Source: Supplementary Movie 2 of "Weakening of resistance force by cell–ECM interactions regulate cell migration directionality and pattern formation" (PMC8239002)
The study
The authors use microfabrication, optical tweezers and mathematical models to study how the extracellular matrix around epithelial cells relates to their collective migration. The cells are normal human bronchial epithelial (NHBE) cells.

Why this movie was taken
It belongs to a set on fibronectin, an adhesion protein. A PDMS membrane with a hole was soaked in bovine fibronectin and placed on a dish, coating the area under it; cells were seeded through the hole and the membrane was removed after about 4 h. This left a round patch of cells in the middle of a fibronectin-coated area. Here cell density is high; companion movies show low density and a sheet without fibronectin. Single-panel phase-contrast time-lapse, no fluorescent marker. The red dashed line, labelled in the first frame, is the border of the fibronectin pattern; the patch starts on the coated side, below it. The printed clock runs from 0:00 to 23:45, apparently hours:minutes. The scale bar is unlabelled in the frames; the matching figure gives 100 µm. No Matrigel cover is mentioned.

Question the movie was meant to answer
How do cells in a crowded patch behave over time, including near the fibronectin border?

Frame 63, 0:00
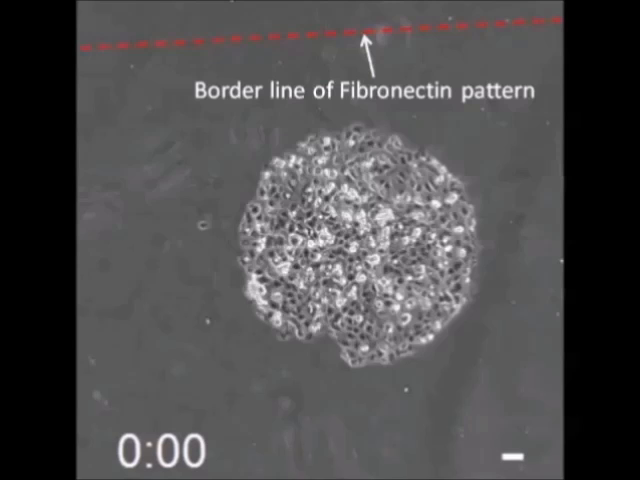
The system is a crowded island of human bronchial epithelial cells, the cells that line and repair the airway, resting on fibronectin they can grip. Such cells generally bind fibronectin through integrins, pull on it with actomyosin, and hold their neighbours through cadherin junctions, so traction at a free edge can be passed inward and turned into collective movement. Lifting the membrane has just given this island a free edge all round, with bare coated ground beyond it and, roughly 400 µm from its nearest edge, a border where the fibronectin ends. The experiment asks whether crowded cells spread, stream or stay put, and whether they treat that border as a limit.

At the start the cells still hold the shape of the hole, a disc about 1.1 mm across with a notch on the side away from the border, and almost none lie outside it. Most are packed edge to edge with small outlines, while many round, phase-bright cells sit among or on top of them; these are probably loosely attached, surplus, dividing or dying cells, which one frame cannot separate. A few regions hold flatter, more spread cells, so density is uneven. The margin shows no obvious leader cells or broad lamellipodia, so outward migration has apparently not yet begun.

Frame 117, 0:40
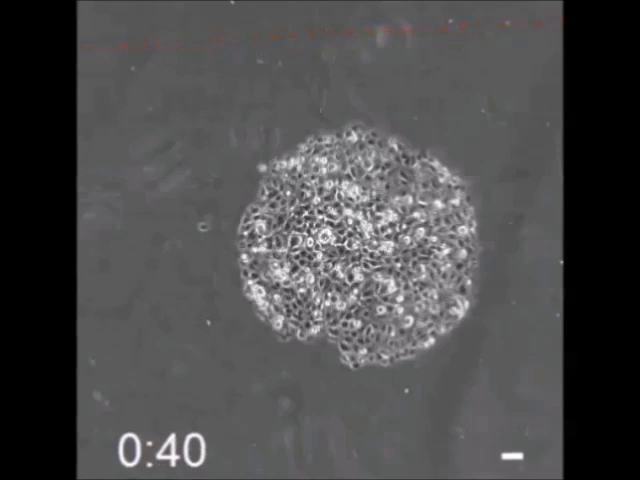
The crowded island is loosening from within before its edge goes anywhere. Over these 40 minutes its cells have drawn apart evenly in all directions, by about 5% in area and with no common heading, while the outline keeps its disc shape and notch to within about a cell diameter. No advance toward the fibronectin border has begun. At one point on the margin a round, phase-bright cell now protrudes, but it has no spread lamella and so looks more like a loosely held cell than a leader.

Inside, several clumps of bright, rounded cells have broken up or dimmed, and more of the sheet, especially its centre, reads as a continuous mosaic of small, closely fitted cells. The patch of flatter cells near the border-facing edge has shrunk. Probably, surplus cells are gaining integrin footholds, flattening and wedging between neighbours as cadherin junctions form, which would itself push the sheet apart. Some may instead have detached, and sharper image contrast may exaggerate the change.

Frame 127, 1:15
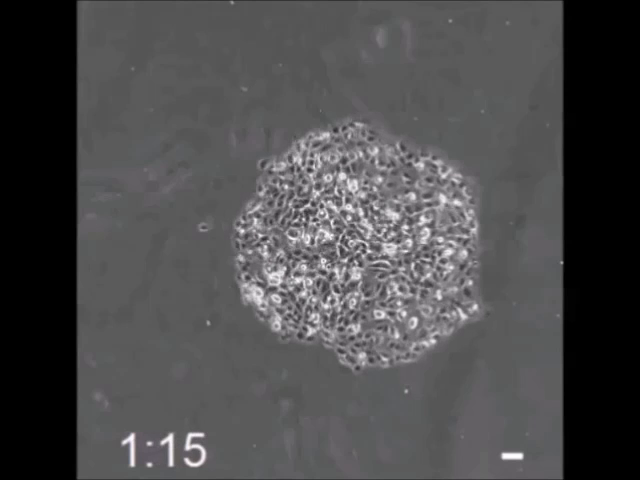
The island has begun to loosen outward, with the edge cells starting to grip the bare fibronectin. Much of the margin has moved out by roughly 10 to 25 µm, about one cell diameter, enlarging the island by about 6%, and the notch has become shallower as cells crowd into it. On the flank away from that notch, a small group now draws out into a pointed corner, possibly the first leader-like protrusion, though no broad lamella can be resolved. The round cell that stuck out of the margin earlier is now darker and flatter, so it was probably attaching rather than coming loose.

Inside, flatter cells occupy more of the side toward that corner, and a few near the centre have become elongated and lie side by side. The whole interior is spreading evenly: outward movement grows from the centre to about 20 µm partway out, then rises no further toward the rim. The crowded middle therefore spreads most, which favours relief of crowding over pulling by the edge. No coordinated stream is evident, and the fibronectin border, whose drawn line has faded, is still far from the cells.

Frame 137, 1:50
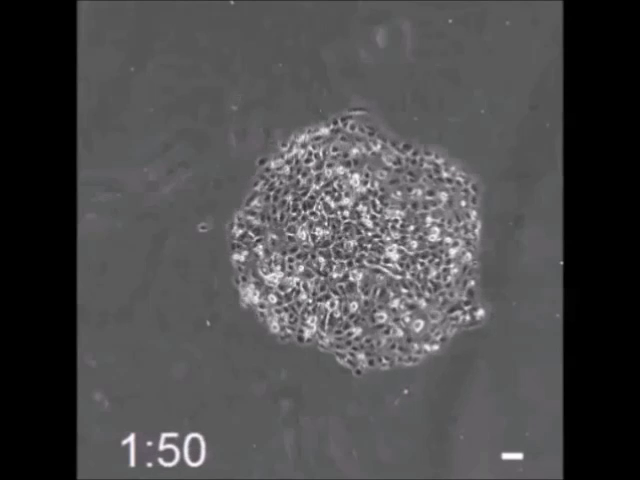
One stretch of the edge has turned from passive loosening to directed advance: the island is sending its first clear protrusion toward the fibronectin border. There, a broad cell with a curved front has moved ahead of its neighbours by roughly 50 µm, with other cells close behind it. It looks like a leader cell, probably pushing out an actin-driven lamella that grips fibronectin through integrins. The rest of the margin still creeps out all round, by only about 10 to 20 µm, so fast outgrowth starts at selected spots. The earlier leader candidate on the flank has not matched it: its tip is now a bright, rounded cell, suggesting weak attachment.

Inside, the elongated cells near the centre have formed a longer aligned strand. The interior keeps spreading evenly, by about 20 µm outward over most of its radius and no more near the leader's opposite side than elsewhere. So this slow dilation doesn't depend on the leader, and flattening of crowded cells is the likelier motor. The border remains well ahead.

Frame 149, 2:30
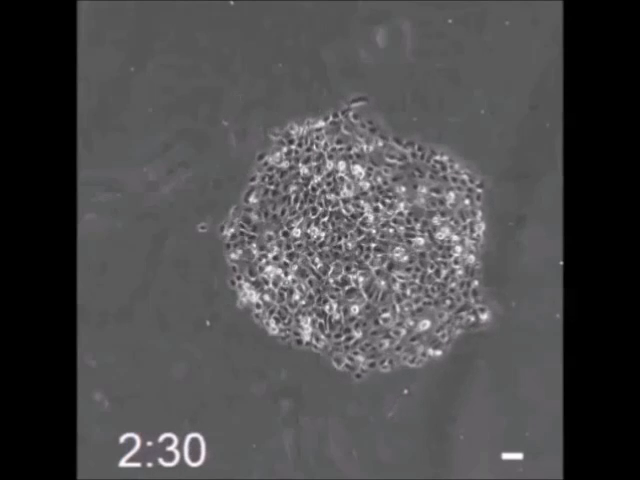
The island's lead protrusion is still advancing, and other parts of the margin have begun to follow, so outgrowth is no longer confined to one site. The leader has moved roughly another 40 µm toward the border and now lies slantwise ahead of the sheet on a narrower connection. Flatter cells form a tapering shoulder behind it, probably because they stay joined through cadherin junctions while spreading or being drawn forward. On the flank opposite the earlier corner, the edge has advanced a few tens of micrometres without so distinct a leader; that corner and the notched side lag.

Inside, more bright clumps have dispersed, leaving a more even mosaic, consistent with cells flattening as the island gains about another 7% in area. The aligned strand near the centre has broken up, so it reflected local rearrangement. Cells throughout the interior still move outward, by about 20 to 25 µm, over a slight common drift toward the border and corner flank. This is even spreading rather than a stream, and the border remains well ahead.

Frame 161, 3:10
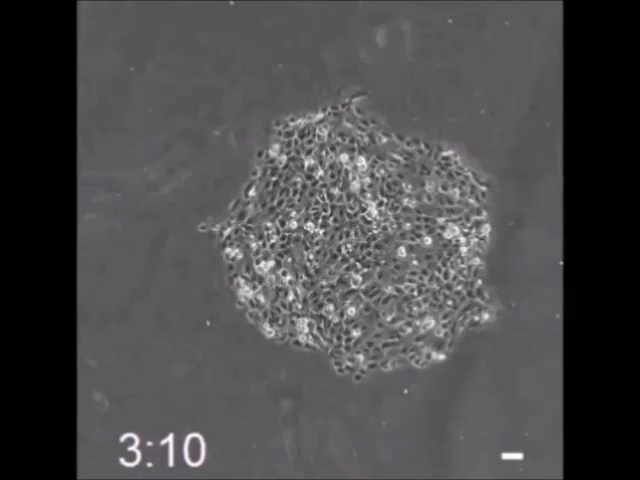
The sheet goes on expanding through its interior as well as along its rim, and now leans toward the border. Recognisable bright cells have shifted roughly 25 to 45 µm in diverging directions: a pair behind the lead protrusion toward the border, several on the corner side outward to that flank, and a clump on the opposite flank outward and borderward. Fixed specks on the dish stay put, so this is not stage drift. Some of these rounded cells may be riding on top, but the texture of the layer beneath moves with them. Outward movement is again no greater at the rim than halfway out, so relief of crowding still fits the even part; the added drift may mark the start of shared crawling.

The leader has gained about another 40 µm and become thinner, with a second fine process beside it. On the flank opposite the corner, cells now form a narrow file reaching a previously isolated cell, which has hardly moved, so the island extended to it. Flatter patches have opened inside, consistent with spreading, while the notched side still lags.

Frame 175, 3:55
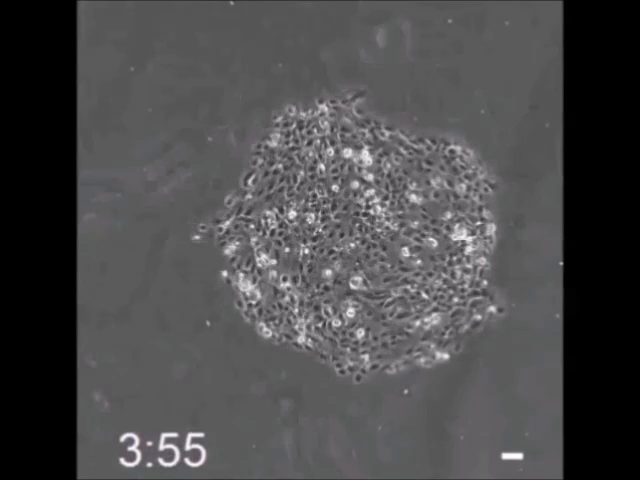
The sheet keeps flowing outward even though its most conspicuous leader has stalled, so that leader alone is probably not driving the motion. Its tip toward the border has gained almost nothing in 45 minutes, while the broad shoulder beside it has advanced roughly 40 to 50 µm. Followers are catching up, blunting the protrusion.

Deeper in, recognisable bright cells have moved about 25 to 45 µm: those toward the opposite flank mainly toward the border, those toward the corner flank outward. Cells near the lower middle, toward the notched side, have hardly moved. The spreading is therefore becoming lopsided, with a shared drift growing within it. Toward the corner, cells are stretched side by side, suggesting local tension or shear.

Bright clumps have separated as flatter cells open between them. A few newly rounded cells persist for several frames; these could be entering division or losing grip. The narrow file came apart early: its foremost cell rounded up against the isolated cell, slid around it and moved off, while the isolated cell stayed put. It probably lost its hold on the sheet and crawled free.

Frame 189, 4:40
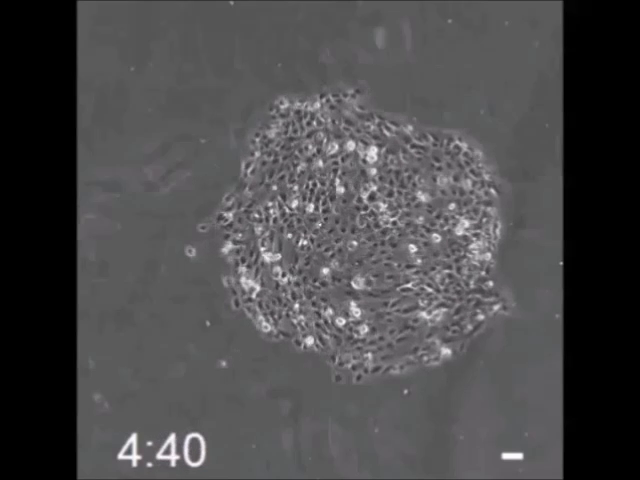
The sheet's outward flow is merging into a shared drift between the border and the corner flank. Bright cells behind the corner-side margin have shifted roughly 30 to 40 µm, those nearer the opposite flank up to 50 µm toward the border, and even rear-side cells now move about 20 µm the same way. Spreading continues within this drift, adding about 5% to the island's area. The margin between corner and border-facing side has gained about 30 to 50 µm.

The corner itself has advanced about 40 µm, and its bright rounded tip has given way to a flatter one, so its weak grip was temporary. Cells behind lie lengthwise toward it, as expected if junctions carry its pull inward, though crowding may still push. The stalled leader near the border is now a blunt row of several cells.

The cell that broke from the opposite-flank file crawled about 65 µm further and flattened, so it is alive and gripping alone. A bright body appearing beside the notched side moved about 10 µm/min, too fast for typical epithelial crawling, so it is probably a shed cell or debris drifting passively.

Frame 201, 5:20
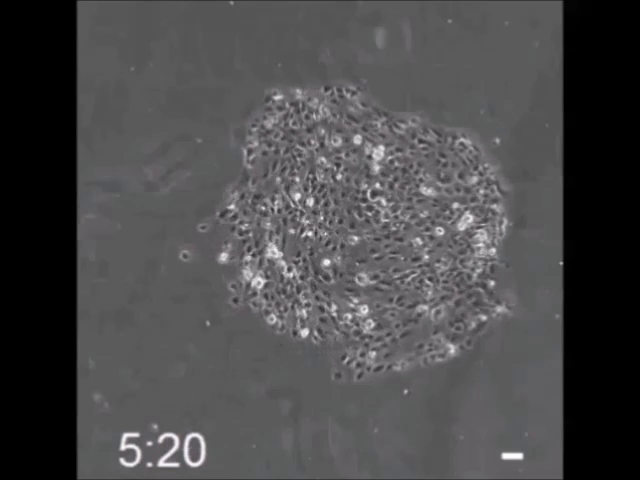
The sheet has stopped spreading and started to travel. Its area grew by only about 1%, after 5 to 7% in each earlier interval, while its cells now share a heading, mostly toward the border with a slant to the corner side, at about 45 µm/h. On the notched side toward the opposite flank, recognisable edge cells shifted steadily about 40 to 45 µm toward the border, and the margin there retreated with them. Crowding alone should push every edge outward, so this favours pull through junctions or shared crawling direction. The furthest rear cells moved less, leaving a sharper indentation beside them.

Interior cells moved roughly 25 to 45 µm. The front is widening rather than lengthening: its shoulder gained about 50 µm while the old leader's blunt row and the corner tip stalled.

On the opposite flank, the lone cell that the file once reached stays where it was as the margin withdraws from it, and more edge cells loosen nearby. Small bright fragments near the centre could mark a dying cell or debris.

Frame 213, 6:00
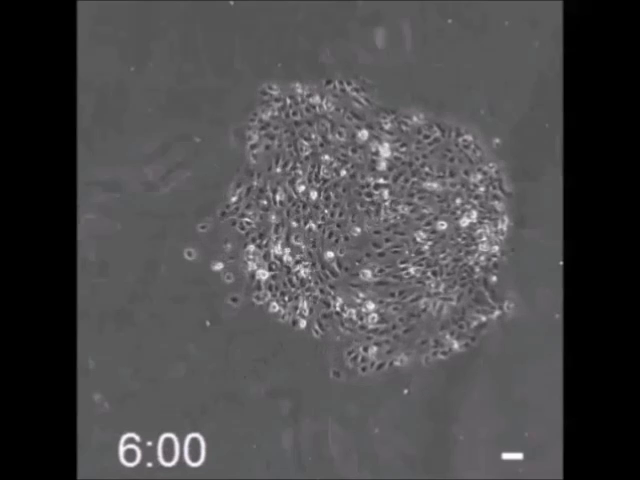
The island is now moving as a body toward the fibronectin border, with no further gain in area. Recognisable cells through its middle and opposite flank shifted about 30 to 55 µm, mostly borderward with a slant toward the corner side. The old leader's blunt row has resumed, gaining roughly 30 µm. Much of the furthest rear has begun following by about 20 to 25 µm, which favours cohesive pull or shared crawling direction over crowding alone.

Cohesion has limits. On the opposite flank several edge cells are stranded as the margin withdraws; one even moved about 50 µm away from the border, and another stayed put at the rear. Probably their junctions gave way before their adhesions, or they crawl independently. The cell that earlier crawled off the file moved roughly 20 µm back toward the island, mostly early on. Near the nearly stalled corner, cells have stretched into a thin strand, consistent with an anchored tip under tension.

A bright, curved structure near the centre has broken into pieces; cell death or rearrangement of loose cells would both fit.

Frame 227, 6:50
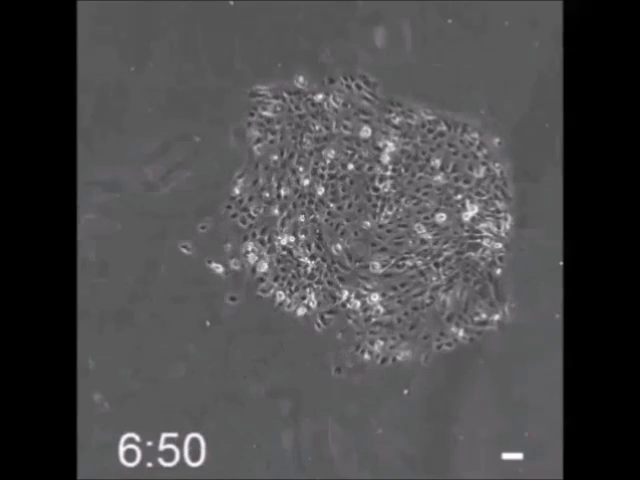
The island's rear is now catching up with its front, strengthening the case for cohesive transport. Rear-edge cells, barely moving until recently, shifted roughly 45 to 60 µm toward the border, while the old leader's blunt row gained only about 25 µm. The sheet is therefore shortening along its direction of travel. Rear retraction, pull from ahead or shared crawling could all contribute.

Interior cells moved about 20 to 60 µm, mostly borderward with a slant toward the corner side. A curved band of elongated cells behind the centre has become clearer, probably reflecting tension or shear. At the front's opposite-flank end, cells stretched outward by about 50 µm, so local spreading persists. The corner has stalled again, although its bright tip has flattened.

Among the stranded cells, one travelled about 70 µm back toward the island, two became elongated, and others stayed put. They grip and crawl, but without neighbours their directions diverge, suggesting that contact helps keep the sheet's movement aligned.

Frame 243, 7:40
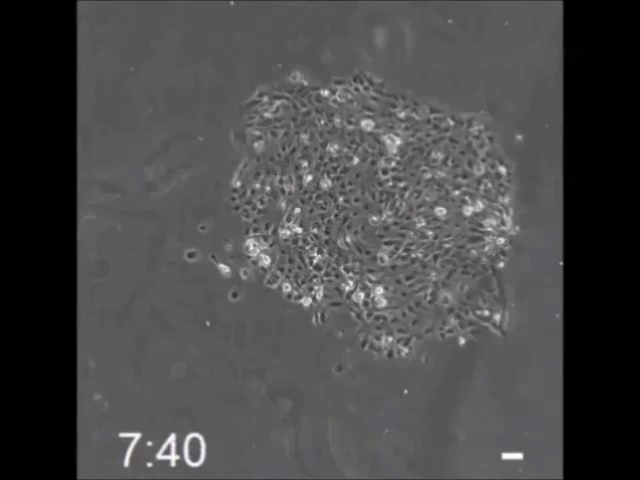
The island is still travelling toward the fibronectin border, and its rear keeps closing on its front. Rear and notched-side edge cells moved roughly 35 to 55 µm borderward with a slant toward the corner side, and interior cells about 25 to 50 µm. The leading row gained only about 20 µm, so the driving pull or shared crawling direction probably extends through the sheet.

On the corner flank, cells lying lengthwise toward the margin push out about 30 µm. The corner has sharpened into a thin point beside a smooth, inward-curving edge. This suggests adhesions holding the tip while contractile neighbours pull away, although no actin cable can be seen.

Three stranded cells moved about 45 to 65 µm toward the island's flank but also away from the border, one trailing a thin tail. Others barely moved, so isolated cells still don't share the sheet's direction. A bright body appeared suddenly off the border-facing end of the corner flank, probably a shed cell or drifting debris.

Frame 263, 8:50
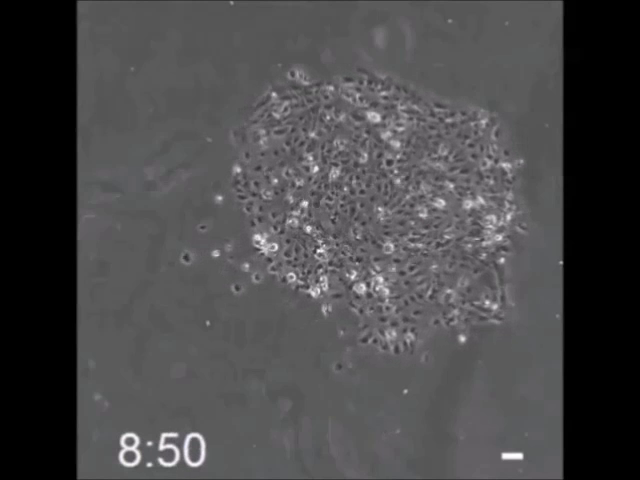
The island's old leading row has stalled while the cells behind it keep coming, so the sheet is compacting along its direction of travel and has lost about 3% of its area. That row gained almost nothing in 70 minutes, yet recognisable cells behind it moved about 45 µm and rear-edge cells about 40 to 60 µm borderward. Nearer the corner flank the front still gained some 30 to 60 µm, so the halt is local. Stalled cells now lie more parallel to the margin, as compression or tension along the edge could cause. The border is still about 180 µm ahead of them, so contact with it probably isn't the cause.

The corner has given way: its sharp tip withdrew roughly 50 µm and became blunter, probably because its adhesions yielded to the contractile, smooth edge beside it. On the opposite flank the margin largely held its place while cells behind it look flatter and more widely spaced, consistent with local stretching.

The stranded cell with a thin tail abruptly became compact within about 10 minutes, then barely moved; lost grip or rounding for division would both fit. A bright body also separated quickly from the opposite flank, then stopped, possibly a shed cell.

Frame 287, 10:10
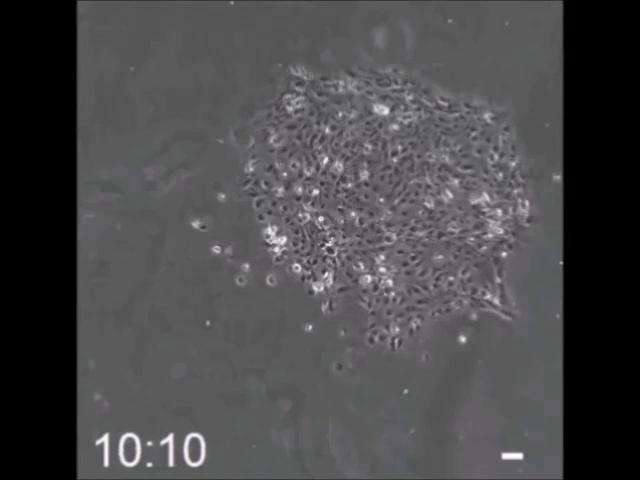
The island keeps travelling as one cohesive body on a slant between the fibronectin border and the corner flank, and only its trailing flank has changed course. Cells on the opposite flank, whose margin held its place before, have been drawn inward about 55 to 75 µm at the edge, now heading mainly toward the corner flank. Cells through the middle moved about 45 µm on nearly their earlier heading, and much of the corner-side margin advanced roughly 50 µm. The corner-ward half of the front gained about 40 to 60 µm toward the border, while the old leading row gained little, with its cells still lying along the margin. The island lost another 4% of its area, as expected when a rear closes on a front.

The corner has re-extended by about 50 µm into a sharp point beside its concave edge. Its earlier collapse was thus temporary, probably one turn of a grip, tension and release cycle.

One stranded cell travelled roughly 160 µm borderward, mostly late, to meet another, and a second closed on the island by about 65 µm. A bright body left the corner flank at about 7 µm/min, probably a shed cell or debris drifting.

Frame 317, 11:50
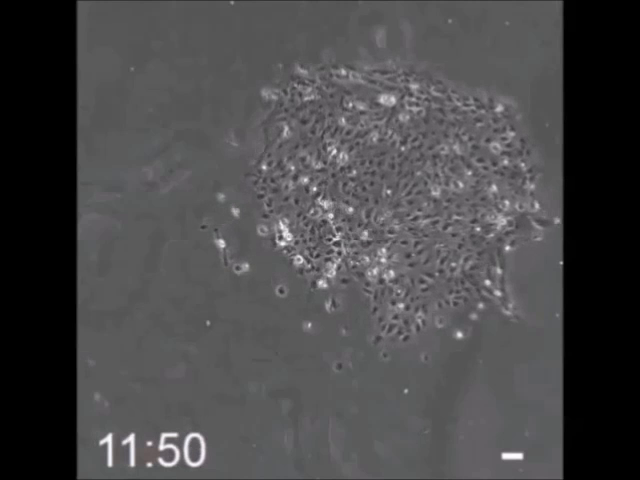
The sheet holds its slanting course between border and corner flank, so its direction is persistent rather than wandering. Recognisable interior cells moved about 40 to 65 µm, or about 35 µm/h, with nearly the heading they had before. The front as a whole has restarted, gaining about 20 to 60 µm, and its cells remain stretched along the margin, as compression from behind or tension along the edge could cause. The island's area has stopped shrinking.

Further along the corner flank, a second slender protrusion has formed beside a newly hollowed edge. The old corner's tip held its position until one of its two supporting strands broke up late in the interval, leaving rounded cells. Traction probably exceeded local adhesion or junction strength there. A rear-edge cell has also been left behind.

Some stranded cells have linked end to end into an elongated chain, suggesting that they can rebuild contacts. Near the slower cells on the opposite flank, a bright branching line has sharpened between cells, possibly a gap or ridge formed by local shear.

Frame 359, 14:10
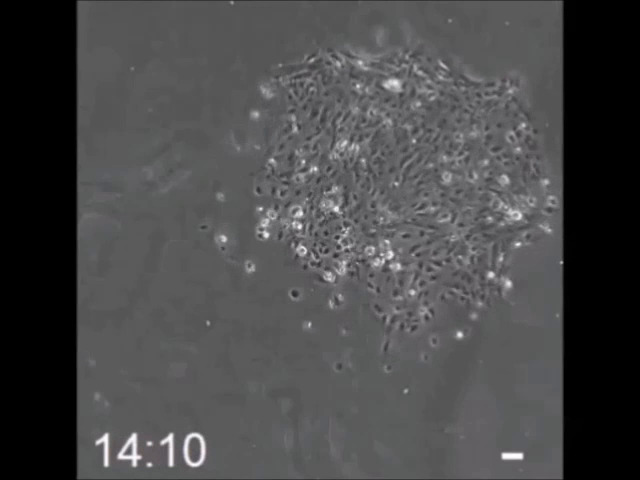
The island's front now outpaces the sheet behind it, so the island lengthens again instead of compacting, and its cells become more elongated and aligned as they travel. The front has gained about 50 µm toward the opposite flank and up to about 100 µm toward the corner side, while recognisable interior cells moved about 50 to 85 µm on a slant between border and corner flank. Their average speed, about 20 to 35 µm/h, is below the earlier peaks. Front cells now form several points with hollow edges between them, as if scattered adhesions hold against contractile neighbours. Behind them, cells slant toward the border, while nearer the rear they lie toward the corner flank, suggesting stretching or shared polarity.

The old corner failed in two steps. Its tip slipped back about 50 µm between roughly 12:05 and 12:45, leaving a thin trail, held again, then retracted abruptly at about 13:35, leaving rounded cells; adhesion probably failed under load. The second protrusion also withdrew.

At the rear, one cell has stretched into a trailing tail. The stranded chain has mostly come apart, leaving rounded cells with a thin thread between them, so those rebuilt contacts were short-lived.

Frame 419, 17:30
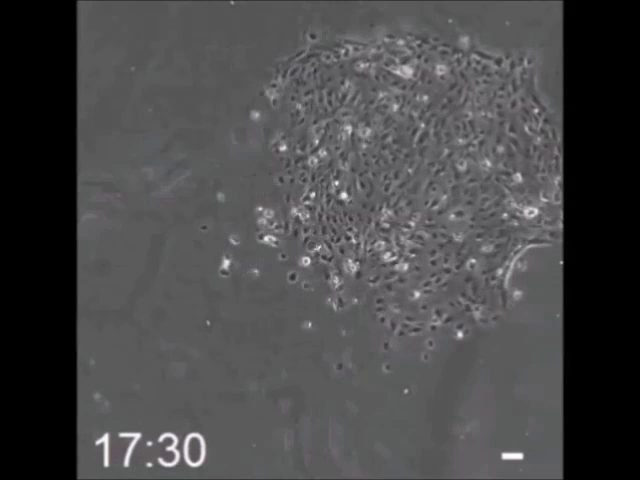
The island is spreading again as it advances, so its cells no longer share one heading. Interior cells moved about 65 to 95 µm between the border and corner flank, or 20 to 30 µm/h, but the furthest rear barely moved and cells below the corner flank spread outward, partly away from the border. The visible area grew by at least 15%, with the corner flank reaching the edge of the view. Front cells gained about 55 to 80 µm, filling several hollows to form a smoother, dome-like margin. Fixed specks carry the border's position forward: the central front is now within about 15 to 50 µm of it, and one forward cell toward the opposite flank touches it.

The band of elongated cells pointing to the corner flank persisted until about 16:20, then broke into shorter cells, probably as tension eased or neighbours rearranged. On that flank, cells below the advancing margin built a smooth, bright concave edge, short at 15:15 and longer by 17:30. This suggests contractile tension between anchored ends; phase contrast cannot show an actin cable.

Opposite-flank cells withdrew up to about 110 µm, leaving a nearly stationary cluster; the rear's tailed cell lost its connection late. Two compact bright bodies carried along for hours are likelier dying or extruded than dividing cells.

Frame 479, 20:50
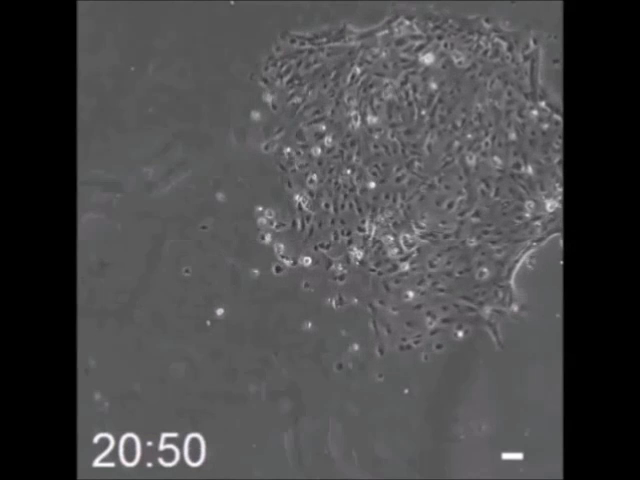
The sheet's centre has crossed the fibronectin border without slowing, while the part of its front toward the opposite flank has settled along it. The central front gained some 85 µm, passing the line at roughly 18:00 to 19:15 and lying about 60 µm beyond it. The opposite-flank part reached the line by about 18:40 and has stayed within some 40 µm of it, its cells elongating parallel to it and its end spreading outward by about 70 µm. This could be guidance by the border or tension along an edge that happens to lie there.

Most recognisable interior bodies shifted about 50 to 120 µm between border and corner flank, roughly 15 to 35 µm/h. On the corner flank, the bright concave edge persists and lengthens, and another cell-lined edge formed late. Rear cells barely advanced; some drew out into slender protrusions from about 19:10, consistent with anchorage under load, so the sheet is stretching.

A stranded pair stretched, then separated by 20:15, one cell moving over 200 µm away from the border. Another appears to have rejoined the opposite-flank cluster. One carried bright body slipped abruptly past its neighbours and partly back, so it is probably loose on top and a poor tracer of the sheet.

